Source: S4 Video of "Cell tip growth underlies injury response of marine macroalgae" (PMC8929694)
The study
The authors cut the thalli of many marine macroalgae (red, brown and green seaweeds), record how they respond over days, and film four species at the cellular level after injury.

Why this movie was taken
It is one of the live recordings of Cladophora albida, a green alga with branched filaments one cell wide; its cells contain multiple nuclei. Wild-collected material kept in the laboratory was cut into pieces under 2 mm, incubated for 30 min with Hoechst 33342 (stains DNA and also the cell wall) and injected into a 15 µm high PDMS microfluidic device in modified seawater at 23°C. Lower panel: Hoechst, 405 nm laser, spinning-disc confocal, 40× lens, single focal plane. Upper panel: apparently transmitted light of the same field. The printed clock runs from 0 to 2100 min; 211 frames imply about 10 min per frame. Scale bar 50 µm. Any arrows were added by the authors.

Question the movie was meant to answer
What do the cells near a cut site, and their nuclei and cell walls, do over time after severing?

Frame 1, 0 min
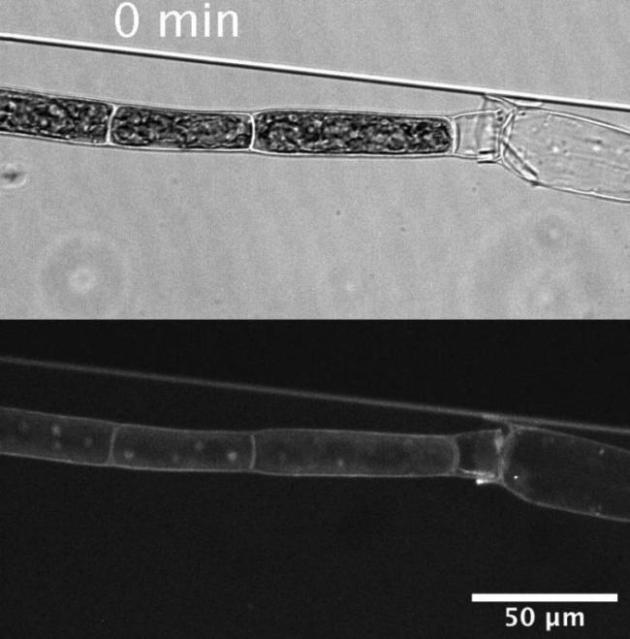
Cladophora albida builds its filament from a single row of large multinucleate cells, each with a peripheral layer of cytoplasm and chloroplast around a vacuole, enclosed by a strong wall that resists turgor. In this group of algae, nuclear division is not tightly coupled to cell division, and complete cross walls without plasmodesmata isolate each cell. A cut should therefore empty the severed cell without draining its neighbour. The experiment asks whether that neighbour, now at the end of the fragment, merely survives or reorganises its nuclei and wall to grow again.

At the start, the living cells look intact: dense, granular chloroplast material fills them right up to their cross walls, with no sign of plasmolysis. The last living cell abuts a short, empty compartment with creased and torn walls, followed by a wider, empty cell wall, so the damaged part has lost its protoplasts. Its end wall curves outward into the empty compartment, probably because turgor is no longer opposed from that side. Hoechst outlines the walls and marks several separate, rounded spots per living cell, most likely interphase nuclei; one focal plane undercounts them. The empty part lacks a comparable set of nuclei, and its strongest signal comes from the folded, damaged wall. No outgrowth is visible yet.

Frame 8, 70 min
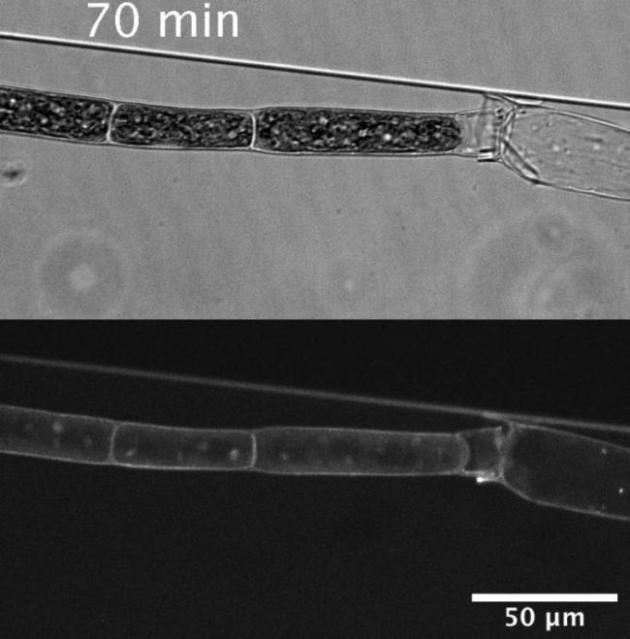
The last living cell has begun to regrow, pushing its end wall into the empty stump of its dead neighbour. The tip barely moves for the first 40 min, then advances steadily, and by 70 min the end wall lies about 4 µm further out as a rounder dome. The cross wall at the other end of this cell holds its position, so the cell has lengthened rather than slid. The next living cells do not visibly lengthen.

Turgor probably supplies the force, while local wall loosening lets the end wall yield. Pure elastic bulging fits less well, because it should come promptly after pressure is lost next door. The Hoechst-stained wall stays continuous around the dome, but looks less sharp in transmitted light, perhaps because it is thinning or curving. Chloroplast-rich cytoplasm follows it closely, so the protoplast is extending too. The nuclei remain separate spots with no clear division or gathering at the tip, so this early growth does not visibly depend on either.

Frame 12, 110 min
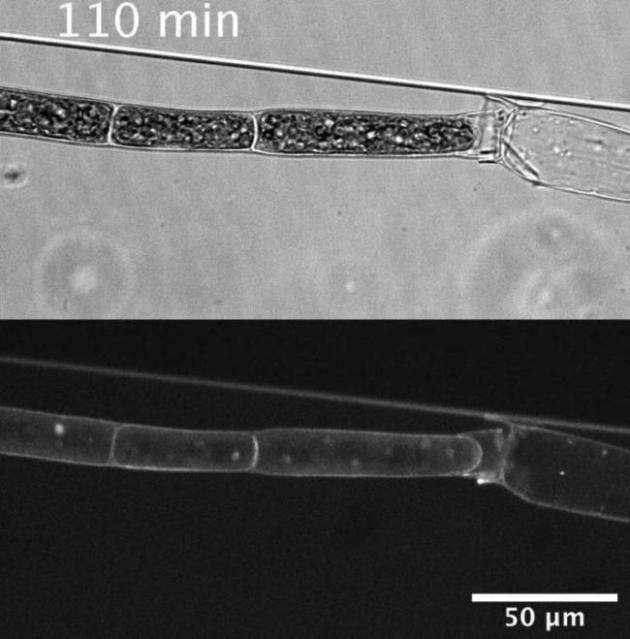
The last living cell keeps growing at its tip, and its end wall now reaches almost to the torn rim of the stump. The dome advances about 4 µm in 40 min while the cross wall at the cell's base shifts by 1 µm or less, so nearly all of this is real elongation. After the initial lag the pace stays close to 6 µm per hour. Such sustained advance supports wall yielding with new wall added, rather than elastic bulging, although Hoechst cannot distinguish new wall from old.

The tip extends inside the dead neighbour's wall, which stays in place like a sleeve. Chloroplast-rich cytoplasm fills the dome closely behind its wall.

Several nuclei now lie in the distal part of the cell, and the two nearest the tip seem to have advanced with it while one near the base stayed put. They are probably carried with the extending cytoplasm, but a focus change could also reveal different nuclei. No nuclear division or new cross wall is visible.

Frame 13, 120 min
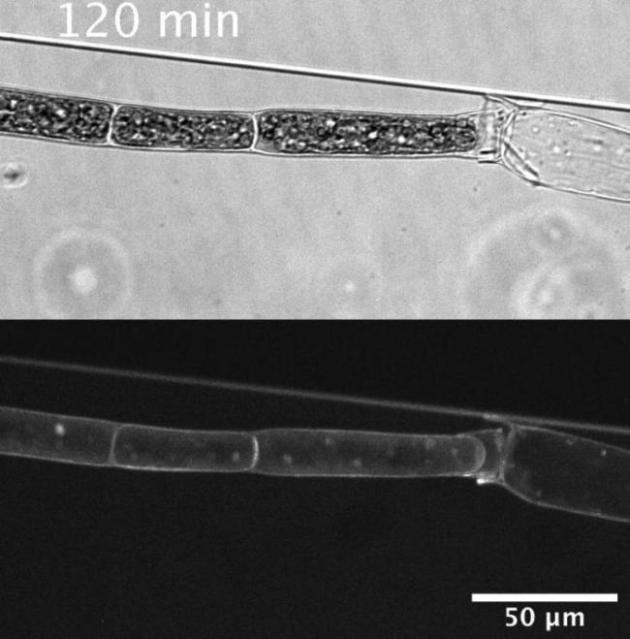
The last living cell keeps extending at the pace already set: its Hoechst-stained end wall advances about 1 µm in 10 min, toward the torn rim, while its basal cross wall stays put. The chloroplast-rich cytoplasm follows, so the wall and protoplast are still advancing together, as expected if turgor is stretching a yielding tip that is being reinforced with new wall.

The nuclei keep nearly the same arrangement, so they can be matched individually. The two nearest the tip shift forward by roughly 1 µm, whereas those in the basal half hardly move. One step this small is close to measurement error, but it favours the earlier idea that distal nuclei travel with the extending cytoplasm, rather than different nuclei coming into focus. Whether they are carried passively or moved along the cytoskeleton cannot be told here. The neighbouring living cells show no elongation, and no nuclear division or new cross wall is visible.

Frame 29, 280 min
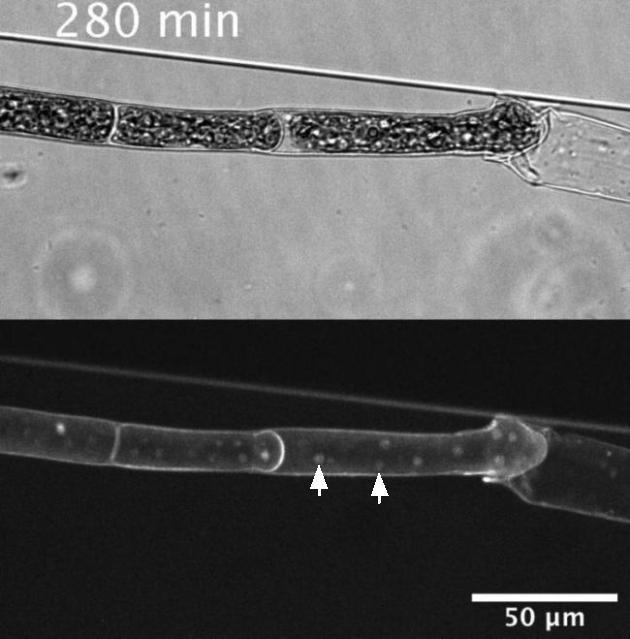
The last living cell has grown out of its sleeve: its end wall advances about 21 µm in 160 min (near 8 µm per hour, faster than before), passes the torn rim, swells where the sleeve no longer confines it, and now pushes into the collapsed end of the wider dead compartment. Its wall yields most at the tip, which fits turgor-driven apical growth.

The nuclei behind the tip move about 20 µm forward with it, and the most basal traceable one about 11 µm. The protoplast as a whole therefore probably shifts tipward inside mostly stationary side walls; chloroplast material has also withdrawn from the basal cross wall, leaving a clear gap. The arrows mark two spots in the basal half, but none has clearly divided.

The second living cell now responds too. Its distal cross wall bulges about 9 µm into the growing cell, with chloroplast and a nucleus following. Pressure in the growing cell has perhaps fallen as its tip yields, though wall growth by the neighbour could contribute.

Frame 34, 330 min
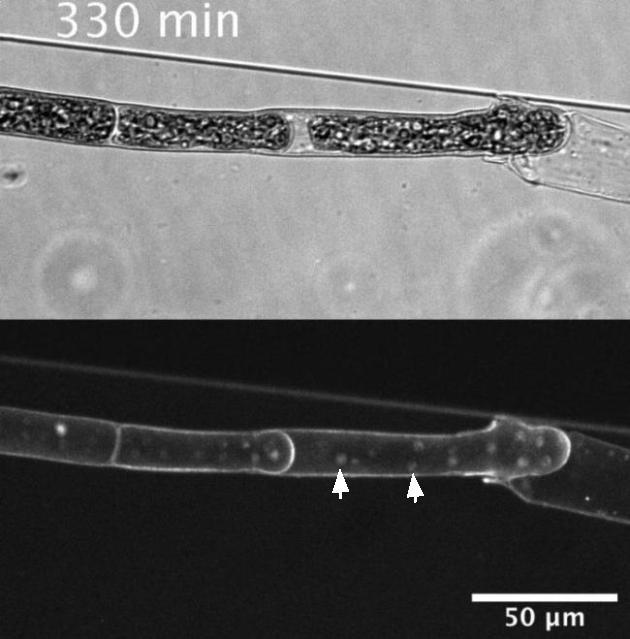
The last living cell keeps growing at its apex and is drawing its contents forward: the end wall advances steadily by about 8 µm in 50 min, as a smooth dome pushing into the wider dead compartment. Chloroplast material retreats about 6 µm at the base while the cross wall there advances only about 3 µm, so the clear zone between them roughly doubles. No Hoechst-stained wall bounds it, so it is probably expanded vacuole or thin cytoplasm.

Nuclei no longer all keep pace with the tip. Those in the middle, including the distal arrowed one, move about 12 µm, the apical ones about 8 µm, and the basal arrowed one about 7 µm. Simple stretching would not make middle nuclei outrun the tip; cytoplasm streaming into the swollen apex or cytoskeletal transport could. Neither arrowed nucleus divides.

The second cell bulges further, with a nucleus following, while its basal cross wall stays fixed. This continues its lengthening into the base of the growing cell.

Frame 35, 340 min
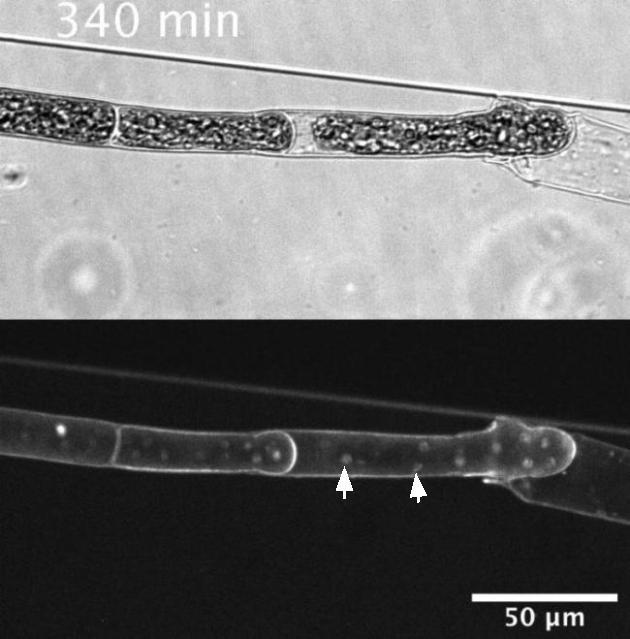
The last living cell keeps extending at its apex and drawing its contents after it, at an unchanged pace. Its Hoechst-stained end wall advances about 1.7 µm in 10 min, still a smooth dome, deeper into the dead compartment. The basal edge of its chloroplast mass follows by about 1.5 µm, while the second cell's bulging cross wall gains less than 1 µm, so the clear zone at the base widens slightly.

The nuclei from base to apex all shift tipward by roughly 1.3 to 2 µm, keeping their order. Over this step the middle nuclei do not clearly outrun the tip, so the interval neither supports nor excludes the extra transport suggested earlier; forward movement of the whole cytoplasm is enough to explain it. The basal arrowed nucleus remains a single round spot. The distal one is fainter and less regular beside the side wall, which could be an early change before division or simply its position relative to the focal plane; no separated pair is visible.

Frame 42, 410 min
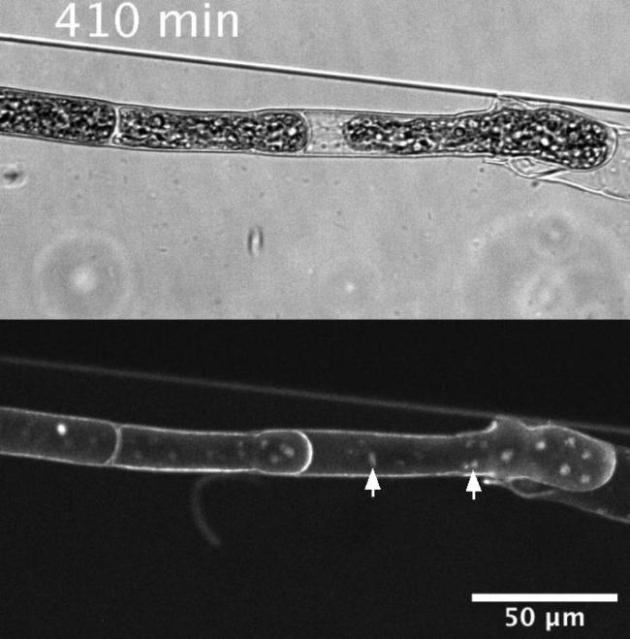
Mitosis begins in the growing cell's basal and middle region, without any cross wall forming. The basal arrowed nucleus brightens as a compact spot, then becomes a short bar set across the cell by 410 min, as condensed chromatin on a spindle would. The distal arrowed nucleus stays single until 400 min, then appears as two small bright dots about 3 µm apart, probably separating daughters. A fainter nucleus beside each of them also looks double at 410 min, so several neighbouring nuclei are probably dividing nearly together. The apical nuclei remain rounded, so the timing is regional rather than cell-wide. The irregular shape at 340 min was probably not yet division.

Growth quickens to about 12 µm per hour: the tip advances some 14 µm and bends along the dead wall. Apical nuclei roughly keep pace, while the distal arrowed one moves about 19 µm and the basal one only 9 µm. Middle nuclei again outrun the tip, supporting added streaming or cytoskeletal transport into the swollen apex. Chloroplasts leave the base faster than the second cell bulges in (about 11 versus 5 µm), so the clear, probably vacuolar, zone widens.

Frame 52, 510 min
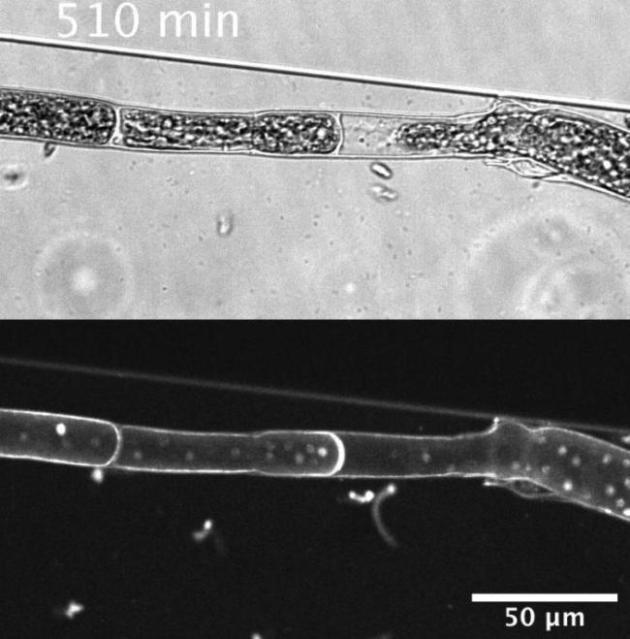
A wave of mitosis passes through the last living cell from its middle and base toward its tip, still without a cross wall. By 420 min the bar of the basal arrowed nucleus splits across the cell into two spots about 5 to 6 µm apart, one central and one against the side wall. Both then move tipward, the wall-side sister ahead, reaching roughly 10 µm apart by 510 min. A third spot behind them is probably a product of the fainter neighbouring nucleus. In the swollen part, rounded nuclei give way to pairs at about 450 and 460 min, and one nearer the tip at about 490 min. A cue spreading through the shared cytoplasm could time this, but none is reported here.

The tip holds its earlier pace at first, then leaves the field by about 460 min, so later apical growth is no longer measurable. The basal edge of the chloroplast mass retreats about 18 µm and tapers away from the side walls, while the second cell's cross wall follows by about 11 µm, so the clear zone widens to roughly 18 µm. It is still probably vacuole: a retracted naked protoplast could hardly sustain turgor.

The second cell has lengthened while its basal wall stays nearly fixed, and several nuclei cluster behind its Hoechst-bright dome. That sustained advance suggests real wall growth inside the last cell's old wall, not just passive bulging.

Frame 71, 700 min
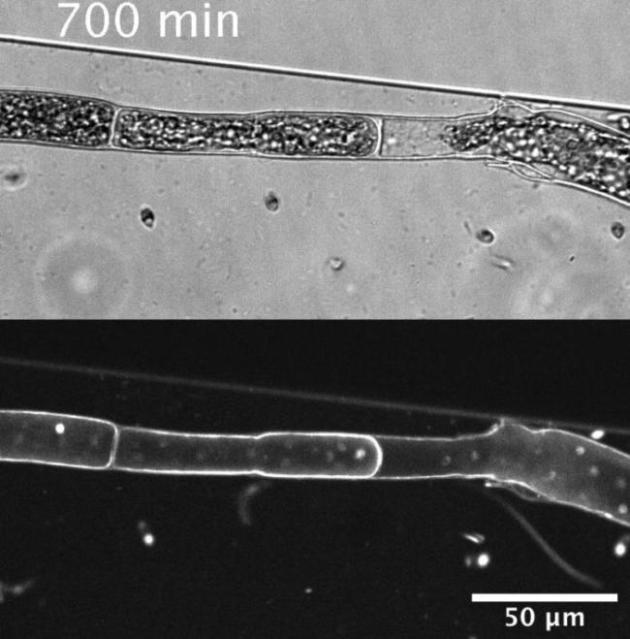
Regrowth pauses and then resumes in both moving cells. From about 540 to 610 min the terminal cell's contents almost stop, moving only about 2 µm, and the second cell's dome slows from 6 to 7 µm per hour to about 3. The cross wall at the second cell's base, until now bowed tipward, flattens by about 1.5 µm over this same time. The second cell could perhaps expand less while its outlet was blocked, so its pressure rose relative to the third cell. What caused the pause is not visible; slower growth of the unseen tip or a change in the surrounding medium are both possible.

By 620 min transport restarts, at about 7 µm per hour in the terminal cell's basal part, and the dome recovers to nearly 5 µm per hour. Over the whole interval the dome gains 13 µm and now lies about 43 µm beyond a step in the side wall that probably marks the original cross wall. Hoechst-bright flanks run from this step to the dome, supporting growth of new wall inside the old sleeve. Its brightest nucleus keeps pace.

The terminal cell's chloroplast edge retreats about 16 µm, leaving a clear zone of about 21 µm. Its two rearmost nuclei, only one of them a probable daughter of the arrowed nucleus, travel with that edge about 9 to 10 µm apart. No cross wall forms, no new division is evident, and the third cell shows no outgrowth.

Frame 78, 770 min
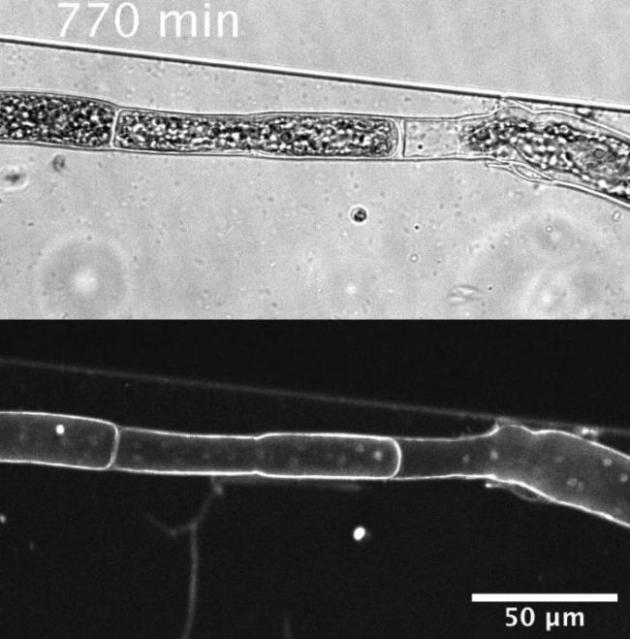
The second living cell now invades the terminal cell's base as fast as the terminal cell moves its contents away. Its domed cross wall advances steadily by nearly 7 µm in 70 min, faster than before, and now lies about 50 µm beyond the fixed wall step. The terminal cell's chloroplast edge retreats about 6 µm, so the clear zone stops widening and stays near 20 µm.

The second cell's leading nuclei keep within about 1 µm of the dome's pace, while those near its base barely move and its chloroplast stays against the basal cross wall. Unlike the terminal cell, it is extending without visibly emptying its rear.

The terminal cell's two rearmost nuclei, still about 10 µm apart, advance 6 to 7 µm, while some nuclei in the swollen part gain about 10 µm, so forward transport there remains faster. One close pair does not separate, so it is not clear evidence of mitosis. No new cross wall forms, and the third cell is unchanged.

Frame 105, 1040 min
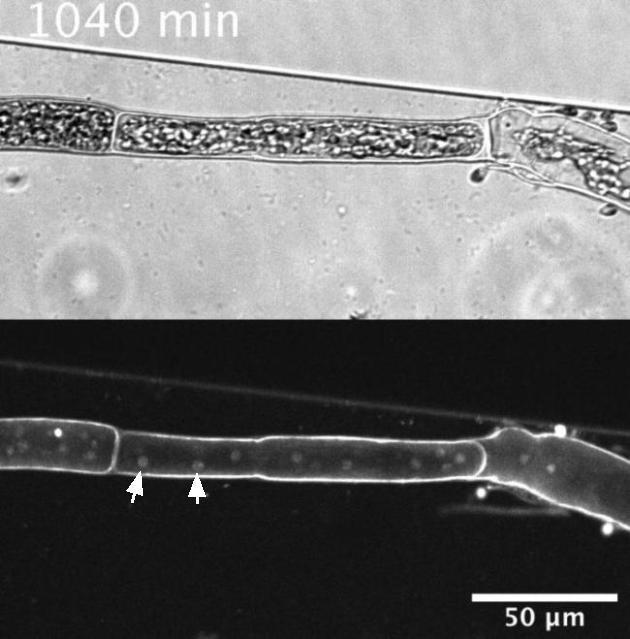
The second living cell is replacing the terminal cell along the filament, now advancing faster than the terminal cell clears its base. Its Hoechst-stained dome moves about 29 µm, at 7 to 8 µm per hour until roughly 950 min, then nearer 5, and reaches the flare at the old torn rim. Its leading nucleus keeps pace while the basal ones barely move, so its nuclei spread along the lengthening cell. The two arrowed nuclei remain separate spots, the basal one stationary and the other drifting 3 to 4 µm; neither has clearly divided.

The terminal cell's chloroplast edge retreats about 19 µm, and its two rearmost nuclei move about 20 µm, still 9 to 10 µm apart but slower after 900 min. The basal clear zone therefore halves to about 10 µm. Chloroplast strands also leave the side walls, probably because the vacuole fills that space. Slower tipward transport may be letting the second cell catch up. No new cross wall forms, and the third cell shows no outgrowth.

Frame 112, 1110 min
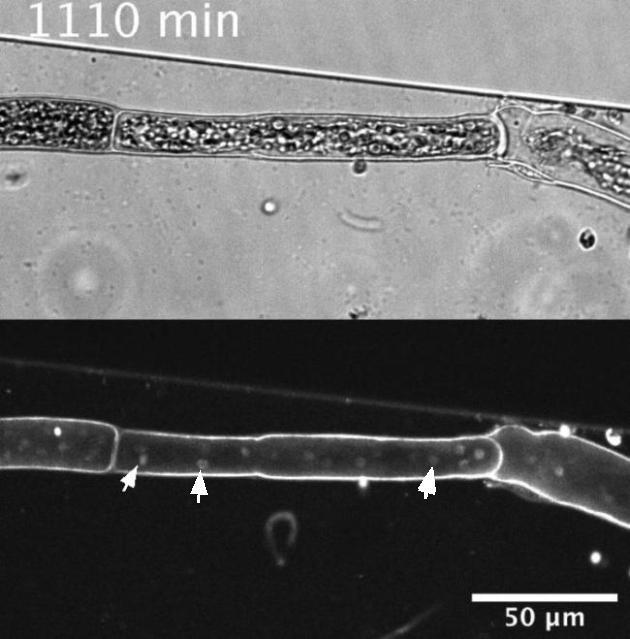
The second living cell keeps regrowing into the terminal cell's base, and some of its own nuclei now look ready to divide. Its domed end wall enters the flare beyond the old torn rim, advancing about 5.6 µm in 70 min, close to 5 µm per hour, while the basal cross wall and old side-wall step stay fixed.

The second cell's nuclei move in a graded way: the most basal hardly at all, the middle ones about 3 to 5 µm and the leading ones 6 to 7 µm. The cytoplasm is probably stretching along the whole cell inside stationary side walls, which spreads the nuclei through its growing volume. By the end the basal arrowed nucleus is a bright, elongated body and an unarrowed nucleus further along also turns oval, as early mitosis would look, although none has split. The newly arrowed distal nucleus is faint and single.

The terminal cell's chloroplast edge and two rearmost nuclei move only about 3 µm, so the dome gains on them. No new cross wall appears, and the third cell is unchanged.

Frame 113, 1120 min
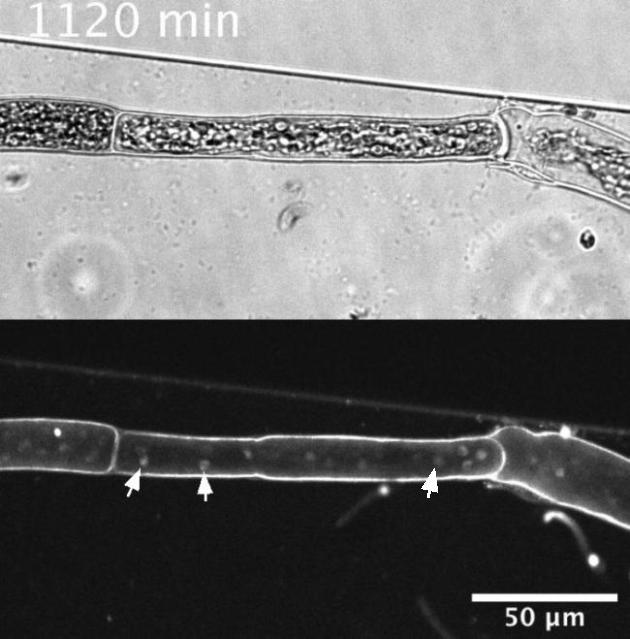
The second living cell continues its slow regrowth into the terminal cell's base: its Hoechst-stained dome advances about 1 µm in 10 min, in line with the recent 5 µm per hour, while its basal cross wall stays fixed. Steady yielding of the end wall under turgor, with new wall being added, remains the likely mechanism.

The second cell's leading nuclei move with the dome by just under 1 µm, and the more basal ones by about half that or somewhat more. These steps are near measurement error, so they only agree with the graded cytoplasmic stretching inferred before. The basal arrowed nucleus is still a bright elongated body, and the next clear unarrowed nucleus toward the tip is now a short bar too. Two neighbours changing alike favours mitosis over chance overlap, but neither has separated into a pair. The other two arrowed nuclei stay single, the distal one faint.

The terminal cell's rearmost nuclei barely move, so the dome keeps gaining on them. No new cross wall forms, and the third cell does not respond visibly.

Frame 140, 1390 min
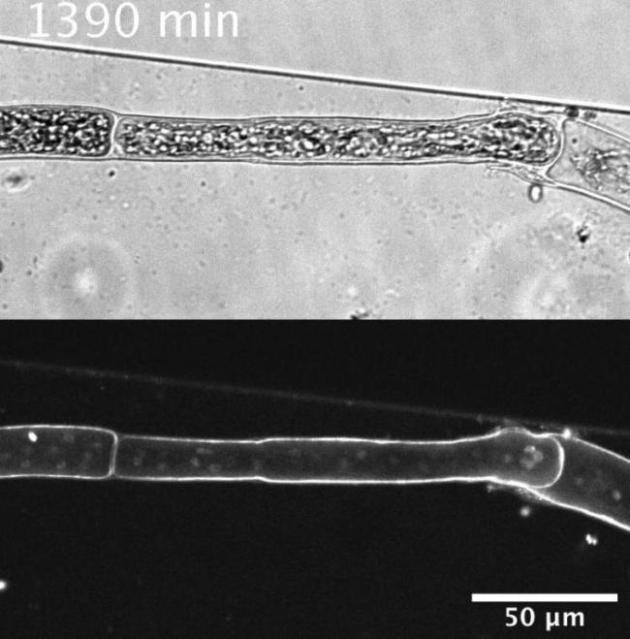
A wave of mitosis runs through the second living cell from base to tip while it goes on growing. The basal arrowed nucleus splits at about 1140 to 1150 min, the next ones along the basal half at about 1160 to 1180, and middle ones by about 1200. The basal half then shows roughly half as many nuclei again in the focal plane. The distal arrowed nucleus first moves about 19 µm in 140 min, while the dome gains 12, which suggests transport beyond stretching. It then divides between 1290 and 1310 min into spots about 6 to 7 µm apart, of which the leading one joins a tight apical cluster and the other lags. No cross wall separates these nuclei, so the cell raises its nuclear number without dividing.

The dome advances about 20 µm in 270 min, falling from 5 to 6 µm per hour to roughly 3. Past the old torn rim the apex widens from about 12 to 18 µm and presses against the terminal cell's flared wall. The same turgor-driven yielding, no longer confined sideways, probably explains both changes. The terminal cell's chloroplast retreats about 15 µm, so the clear zone shrinks further.

The third cell, still without outgrowth, begins to draw its contents away from the wound: from about 1200 min its chloroplast drifts basally, by about 8 µm a short way in but little beside the cross wall.

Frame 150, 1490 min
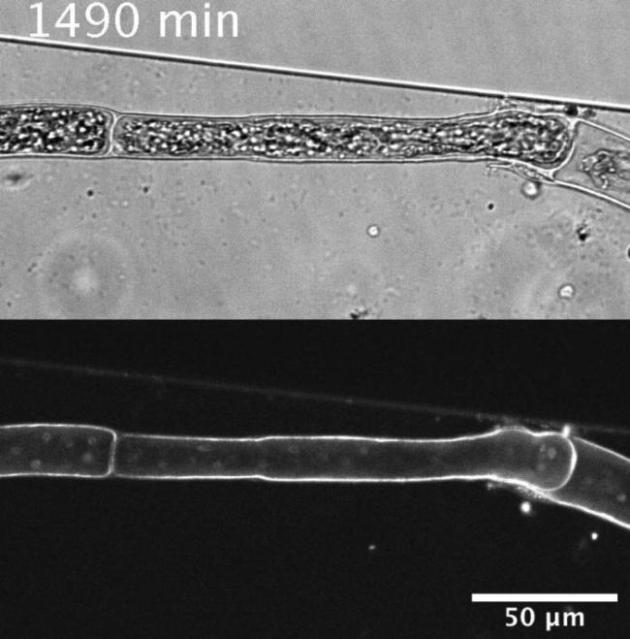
The second living cell goes on advancing slowly while broadening in the flare. Its dome gains about 4 µm in 100 min, near 2.5 µm per hour, and its apex widens from about 18 to 20 µm. Part of the turgor-driven expansion therefore still goes sideways, until the terminal cell's old wall blocks it. Chloroplast fills the broadened apex closely behind its wall.

The apical nuclear cluster moves about 5 µm, roughly with the dome, but loosens, leaving one distinct rounded nucleus beside fainter ones. The nuclei may be spreading into the wider apex, though some have perhaps just left the focal plane; no new division is clear. Middle and basal nuclei hardly move, so displacement is now concentrated near the tip.

The terminal cell's chloroplast edge and nearest nuclei retreat only 2 to 4 µm, so a narrow clear zone persists. The third cell's drift away from the wound speeds up. Its chloroplast moves basally by about 9 µm a short way from the fixed cross wall and about 4 µm close to it, opening a thin gap, and most of its nuclei move the same way. A very bright spot present there throughout leaves view with this flow, so it is carried inside the cell, whatever its nature.

